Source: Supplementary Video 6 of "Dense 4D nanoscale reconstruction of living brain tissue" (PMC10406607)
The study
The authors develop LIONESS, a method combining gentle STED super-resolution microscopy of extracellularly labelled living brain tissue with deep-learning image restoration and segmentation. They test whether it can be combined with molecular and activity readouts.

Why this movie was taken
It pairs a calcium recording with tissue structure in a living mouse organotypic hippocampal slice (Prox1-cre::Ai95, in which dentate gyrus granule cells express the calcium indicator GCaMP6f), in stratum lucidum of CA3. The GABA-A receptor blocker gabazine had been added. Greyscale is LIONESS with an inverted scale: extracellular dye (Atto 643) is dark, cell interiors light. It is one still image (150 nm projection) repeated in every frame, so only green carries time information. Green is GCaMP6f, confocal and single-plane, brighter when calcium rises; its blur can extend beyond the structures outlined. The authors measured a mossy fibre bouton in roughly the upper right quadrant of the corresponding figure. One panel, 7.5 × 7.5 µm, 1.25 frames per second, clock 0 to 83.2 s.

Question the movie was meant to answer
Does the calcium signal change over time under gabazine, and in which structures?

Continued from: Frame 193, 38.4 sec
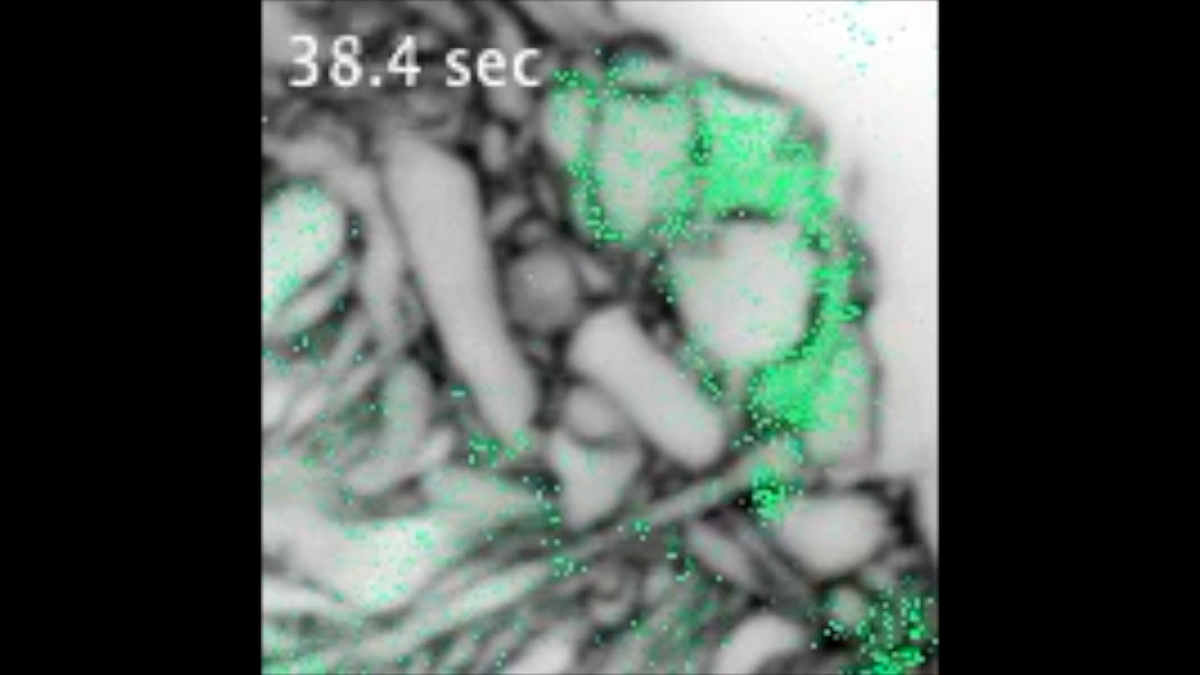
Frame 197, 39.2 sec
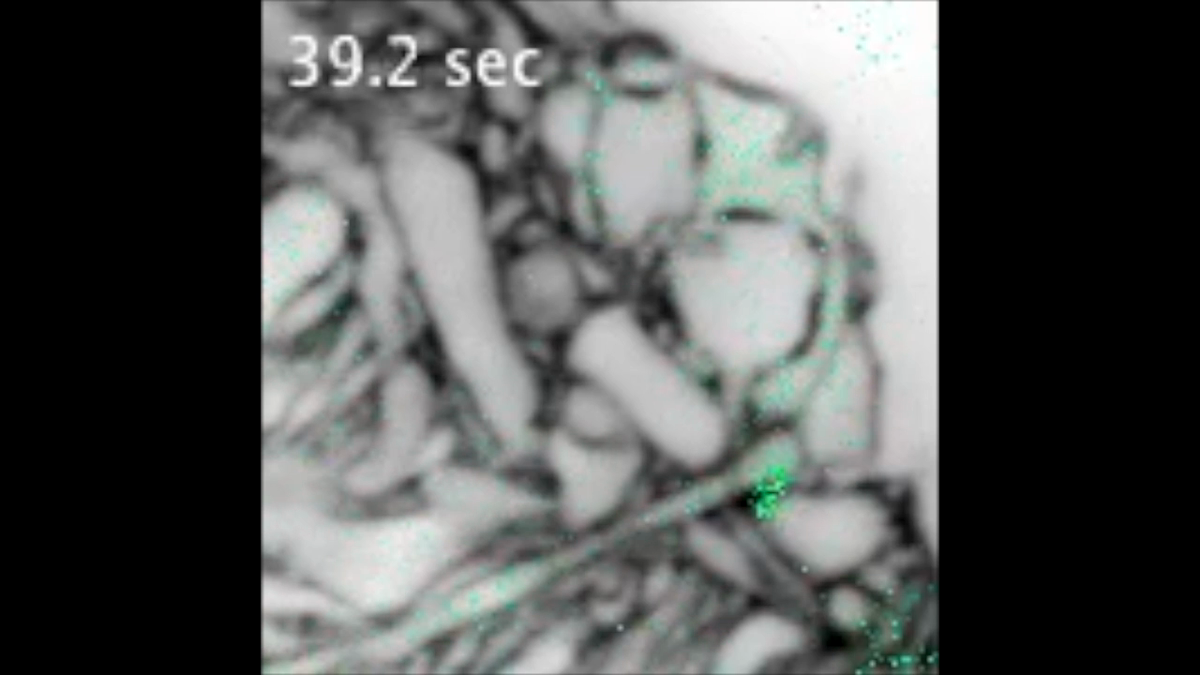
The mossy fibre bouton has already cleared most of its calcium from the second burst: 0.8 s after the brightest sample, only 10-15% of the GCaMP6f rise remains. In hippocampal CA1 dendrites, GCaMP6f signal halves in about 0.3 s after five spikes at 100 Hz (inferred from PMC5138832), so this collapse fits one spike or a short cluster rather than sustained firing. Quick clearance would confine most calcium-triggered glutamate release to a short window, although after longer spike trains mossy fibres can keep releasing asynchronously for seconds (PMC7685170).

The remaining weak signal runs through the upper corner profile, the strip beside the large rounded profile and the lower profile, supporting one indicator-containing bouton curved around an unlabelled spine. The other upper profiles keep a similar share of their smaller rise, mainly along their borders, while the core of the profile beside the corner one is empty. That core may be a second CA3 spine, with its rim and the outer profiles belonging to the bouton or blurred by it.

The opposite lower corner holds more, nearly 30% of its rise, while the large pale profile beside the shaft and the scattered points beyond it are almost back to rest. The compact spot persists through this second transient, again apparently independent.

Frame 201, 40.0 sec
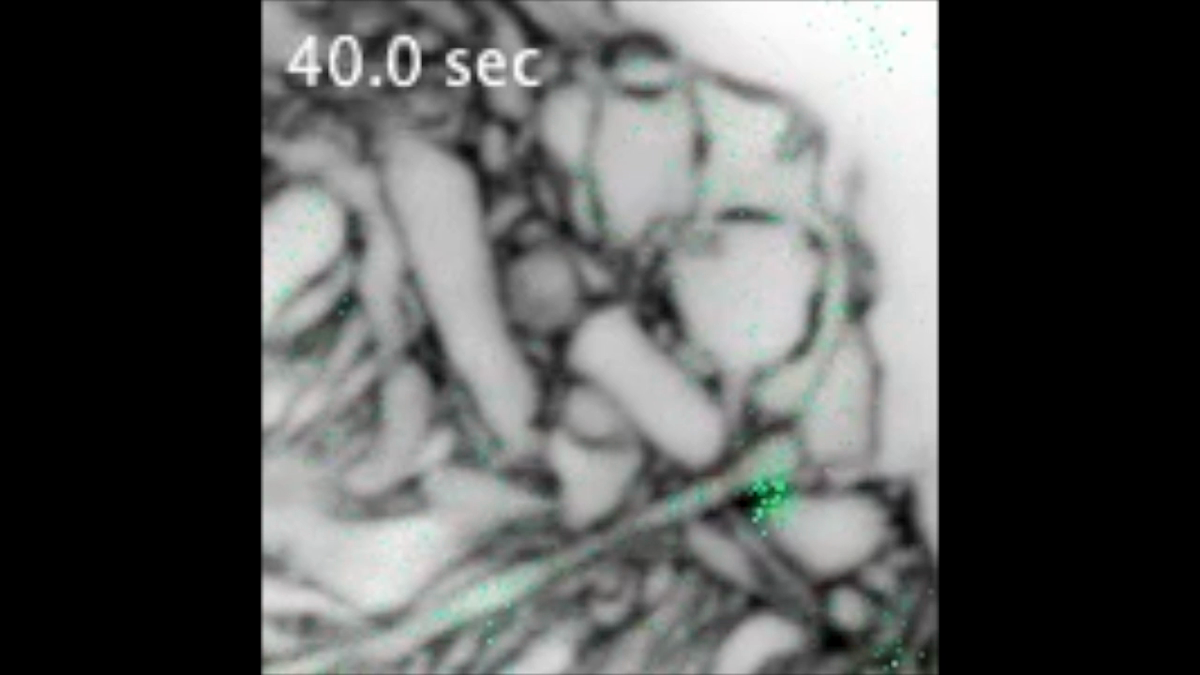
The mossy fibre bouton has essentially finished clearing calcium from its second burst. By 1.6 s after the brightest sample, the GCaMP6f signal in the upper corner profile, the strip beside the large rounded profile and the lower profile has fallen to sparse flicker, about 4-7% of the rise. These three regions decline together, supporting the view that they are one bouton with a shared cytoplasm.

As after the first burst, the visible response lasts about two samples, so the axon probably fired briefly again and then stopped, and calcium buffering and extrusion kept pace both times. The opposite lower corner fades too but keeps a few bright points, about an eighth of its rise, perhaps the tail of a larger response or of a slightly out-of-plane axon.

The shaft's wider stretch still shows only its usual resting patch. The compact spot keeps its usual brightness, with only its grain changing.

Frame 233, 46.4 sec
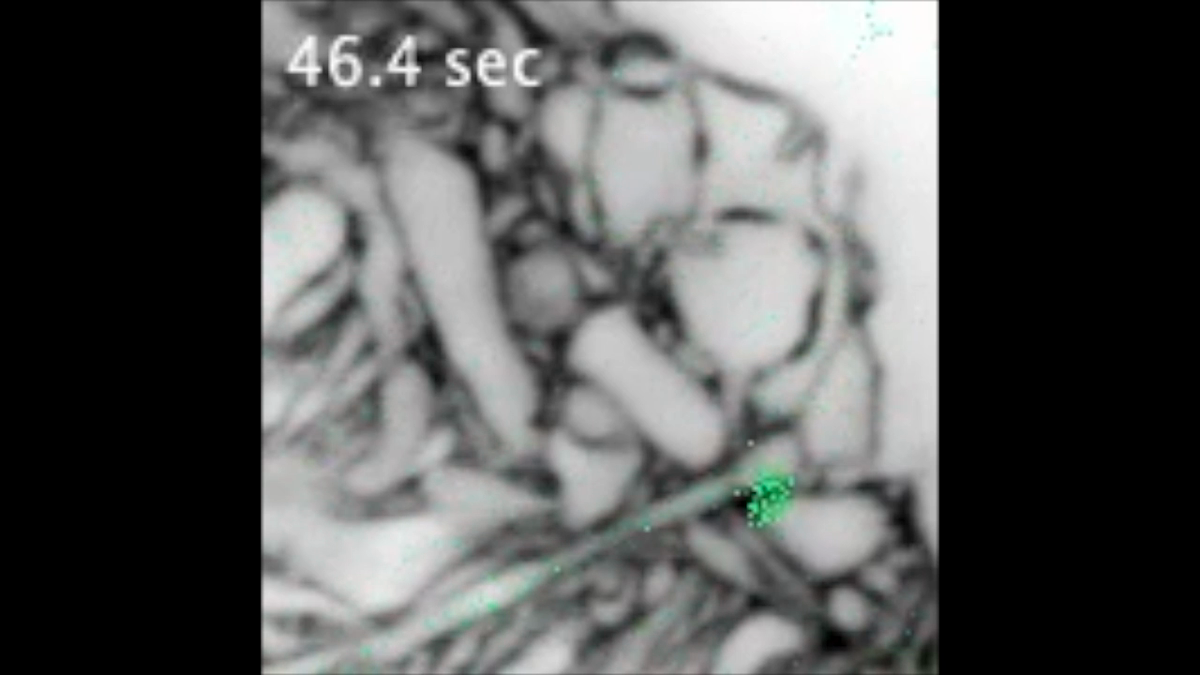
The granule-cell axons have settled back to rest after the second burst and show no new calcium rise through 46.4 s. The few bright points left in the opposite lower corner largely vanish within 0.8 s, so they were probably the tail of that transient. The faint excess in the pale profile beyond the long process also fades over the next samples. The mossy fibre bouton keeps only sparse GCaMP6f flicker.

Recovery after both bursts suggests that calcium extrusion is keeping up and that calcium does not accumulate from one burst to the next. A small residue, enough to influence later glutamate release, could still lie below what GCaMP6f resolves.

The shaft's wider stretch varies only within its resting range. The compact spot remains bright, unchanged by the burst's end.

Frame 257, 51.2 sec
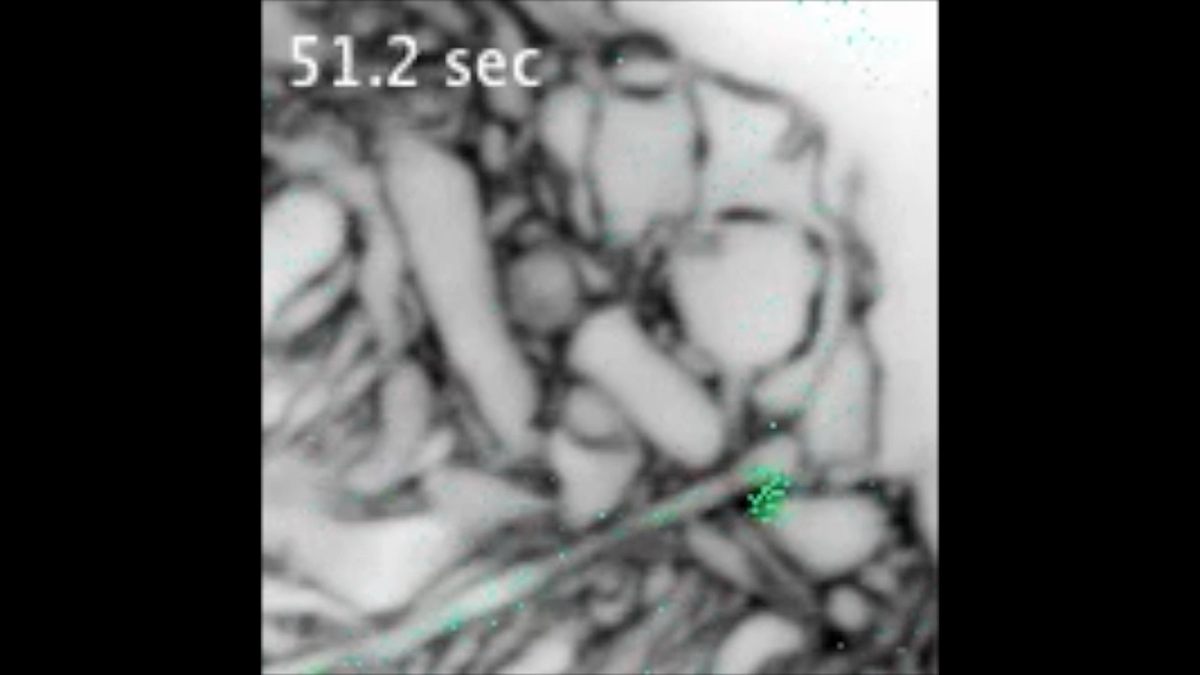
The granule-cell axons stay at rest for another 4.8 s, now about 13 s after the second burst began. GCaMP6f over the mossy fibre bouton remains sparse and within its resting flicker, with no calcium rise in the opposite lower corner or in the profiles beside the shaft. The network is therefore again in a silent interval despite the GABA-A block, probably waiting for enough excitatory drive to recruit these cells.

The probable mossy fibre shaft carries faint GCaMP6f signal along its length, dipping around 48 s and returning, as expected from few photons and resting indicator rather than a spike. I earlier took its lack of response to the bursts as a hint that its granule cell had not joined, but that inference is weak: calcium entry is probably smaller in shafts than in boutons, so a brief spike there could go undetected.

The compact spot varies in density but persists.

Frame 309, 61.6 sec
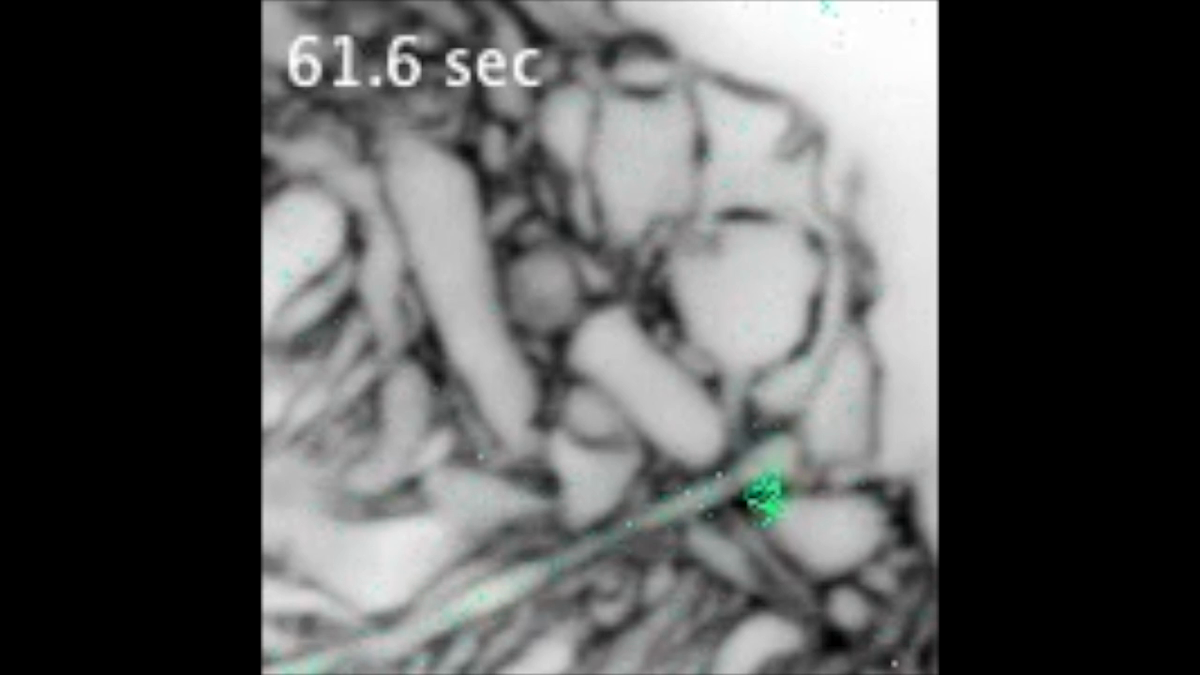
The granule-cell axons remain at rest for another 10 s, about 23 s after the second burst began. GCaMP6f stays sparse in the mossy fibre bouton, in the opposite lower corner and in the profiles beside the shaft, with no gradual rise that would suggest calcium building before another burst. The first two bursts were 24 s apart, so this silence is now nearly as long as the one before it. If a slow network process sets the interval, another burst should come soon, but two events cannot distinguish a rhythm from chance.

The probable mossy fibre shaft keeps its resting signal, including a small, brief bright point in the wider stretch near 56-57 s. That point does not spread along the axon or appear with a bouton response, so photon noise is more likely than a spike. The compact spot still persists without following either burst.

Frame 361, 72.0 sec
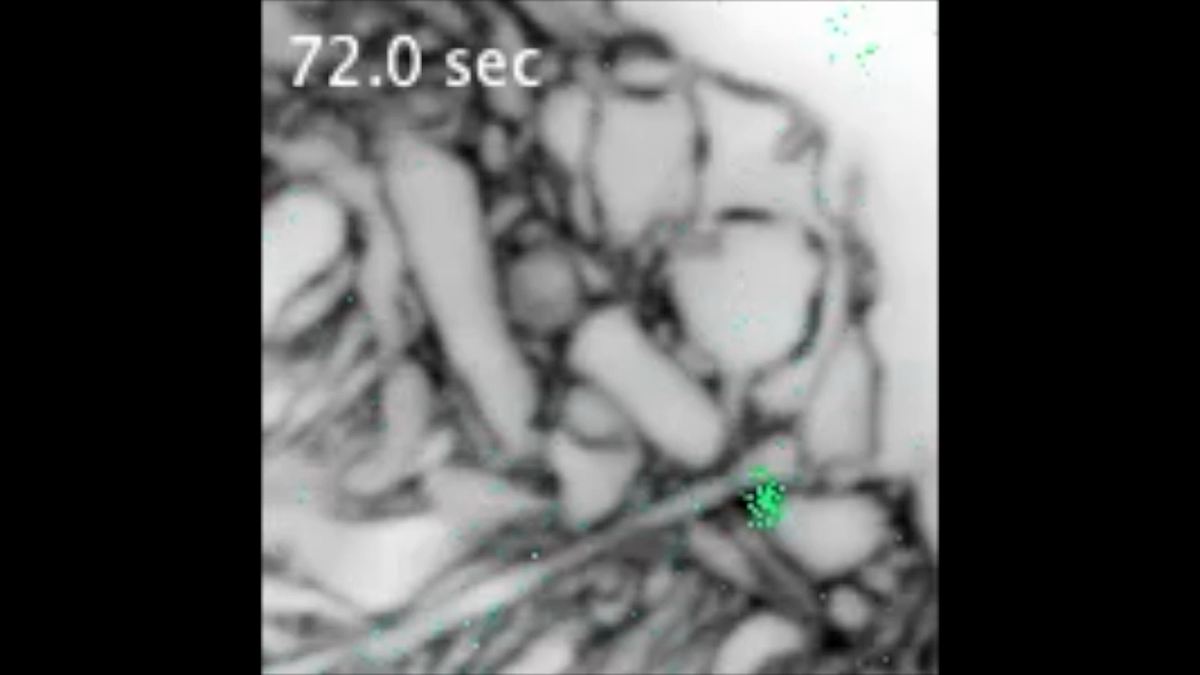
The granule-cell axons stay silent in every 0.8 s sample of this interval, now 33.6 s after the second burst began. GCaMP6f in the mossy fibre bouton, in the opposite lower corner and in the profiles beside the shaft remains at resting flicker. The silence has outlasted the 24 s between the first two bursts, so it weakens my suggestion of a fixed slow interval. Irregular timing fits better: with inhibition blocked, a burst probably still depends on enough excitatory cells happening to fire together. A response like either earlier burst would have shown in at least one sample, though a much weaker one could stay hidden in the photon noise.

The probable mossy fibre shaft looks fainter at 72.0 s, much like its dip near 48 s. This could be photon noise or slight focal drift, and does not establish a fall in resting calcium. The compact spot remains bright, its source still unresolved.

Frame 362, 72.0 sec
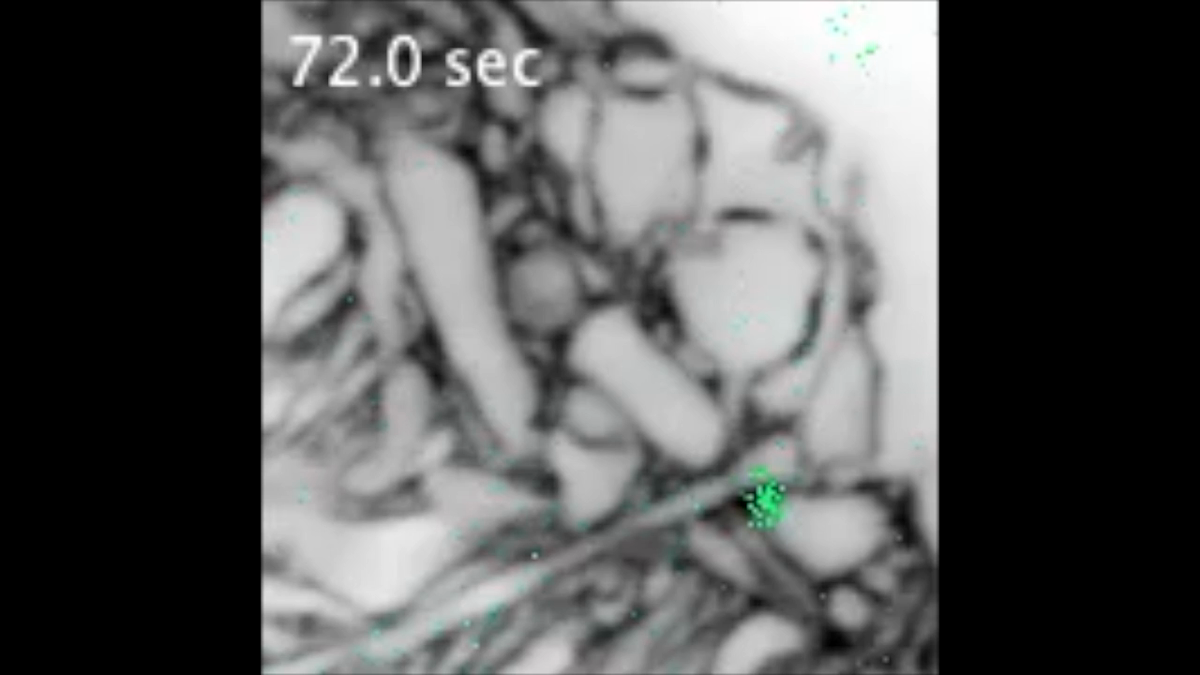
The granule-cell axons show no change because no biological time has passed: the clock still reads 72.0 s and the GCaMP6f signal repeats the same grain, so this is the same calcium sample rather than a second measurement. It adds nothing to the length of the silence under gabazine, and it cannot confirm that the probable mossy fibre shaft has truly dimmed, since independent photon noise would have to be averaged over new samples to tell.

The mossy fibre bouton therefore remains at rest as last described, and the compact spot's unchanged brightness here is not further evidence that its source is steady.

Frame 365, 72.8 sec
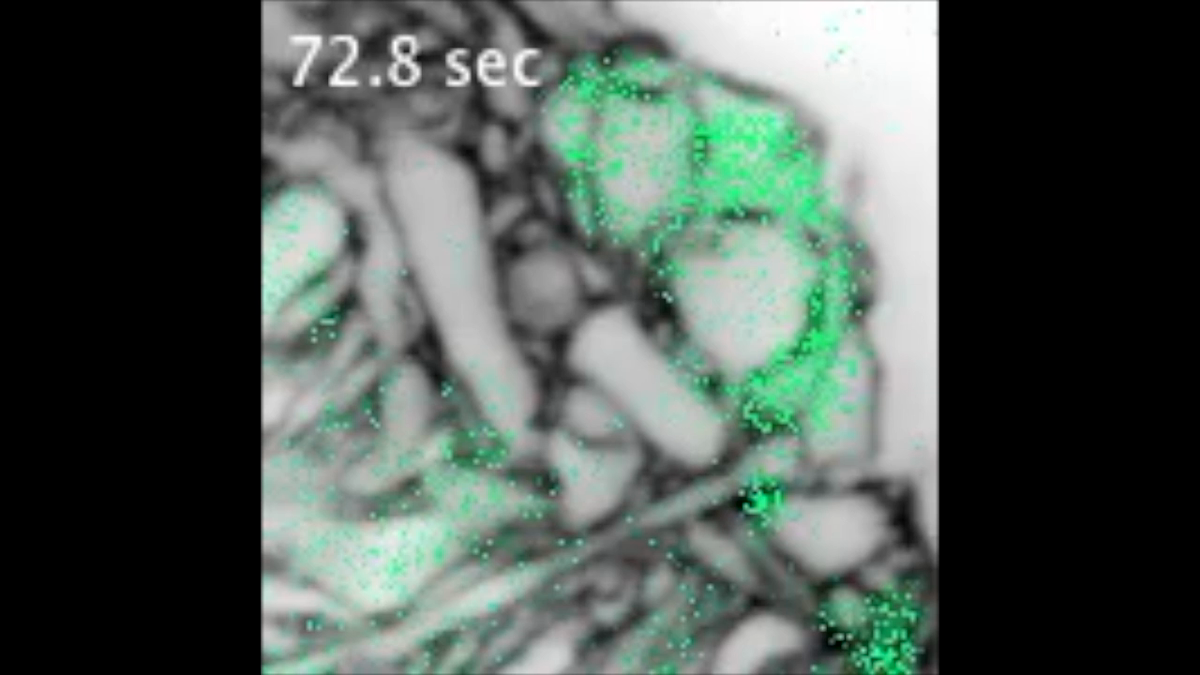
A third burst has reached the granule-cell axons, 34.4 s after the second began. Within one 0.8 s sample, GCaMP6f jumps from rest in the mossy fibre bouton's upper corner profile, the strip beside the large rounded profile and the lower profile. The opposite lower corner rises too, as do the large pale profile and its tapering extension beside the shaft, the pale profile beyond the long process, and scattered points in the neuropil beyond the shaft. Gabazine has probably again let excitation recruit several axons together, although some profiles may be branches of one axon. The intervals of 24 and 34.4 s support irregular bursting, though two intervals are few.

The same bouton regions respond together for a third time, so they very probably share one axon. GCaMP6f outlines the large rounded profile but leaves its interior nearly dark; the neighbouring upper profile also has a paler centre than rim. Both fit unlabelled CA3 spines enclosed by active bouton, with some blur. The wider shaft stretch and compact spot again show no comparable rise.

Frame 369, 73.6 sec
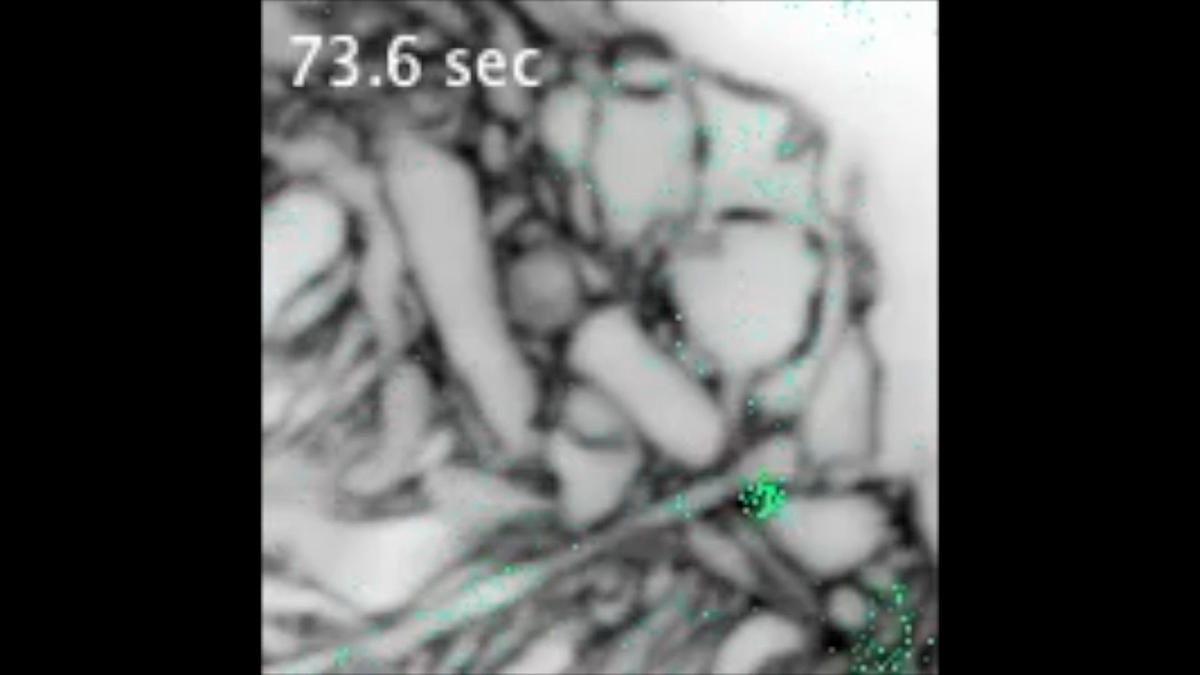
The granule-cell axons have cleared most of the third burst's calcium within one 0.8 s sample. GCaMP6f in the mossy fibre bouton falls to scattered points, about 3-8% of its rise, and the strip beside the large rounded profile is almost empty. The axon therefore probably fired one spike or a short cluster again; three bursts under gabazine have each ended quickly, with no sign that clearance is failing. Different leftovers after each burst may only reflect when the spikes fell between samples.

The profiles beside the shaft are back near rest, while the opposite lower corner keeps about a quarter of its rise. It has held a larger share than the bouton after every burst, so its calcium is probably cleared more slowly, or its response is large enough to hold the indicator near saturation for longer. This also hints that it belongs to a different bouton.

The neighbouring upper profile is nearly empty in its core, while its borders and the corner profile keep a similar sparse remainder, fitting a second spine with bouton around it. The large rounded profile narrows to a neck-like stalk, supporting its reading as a CA3 spine. The shaft's resting patch and the compact spot both persist.

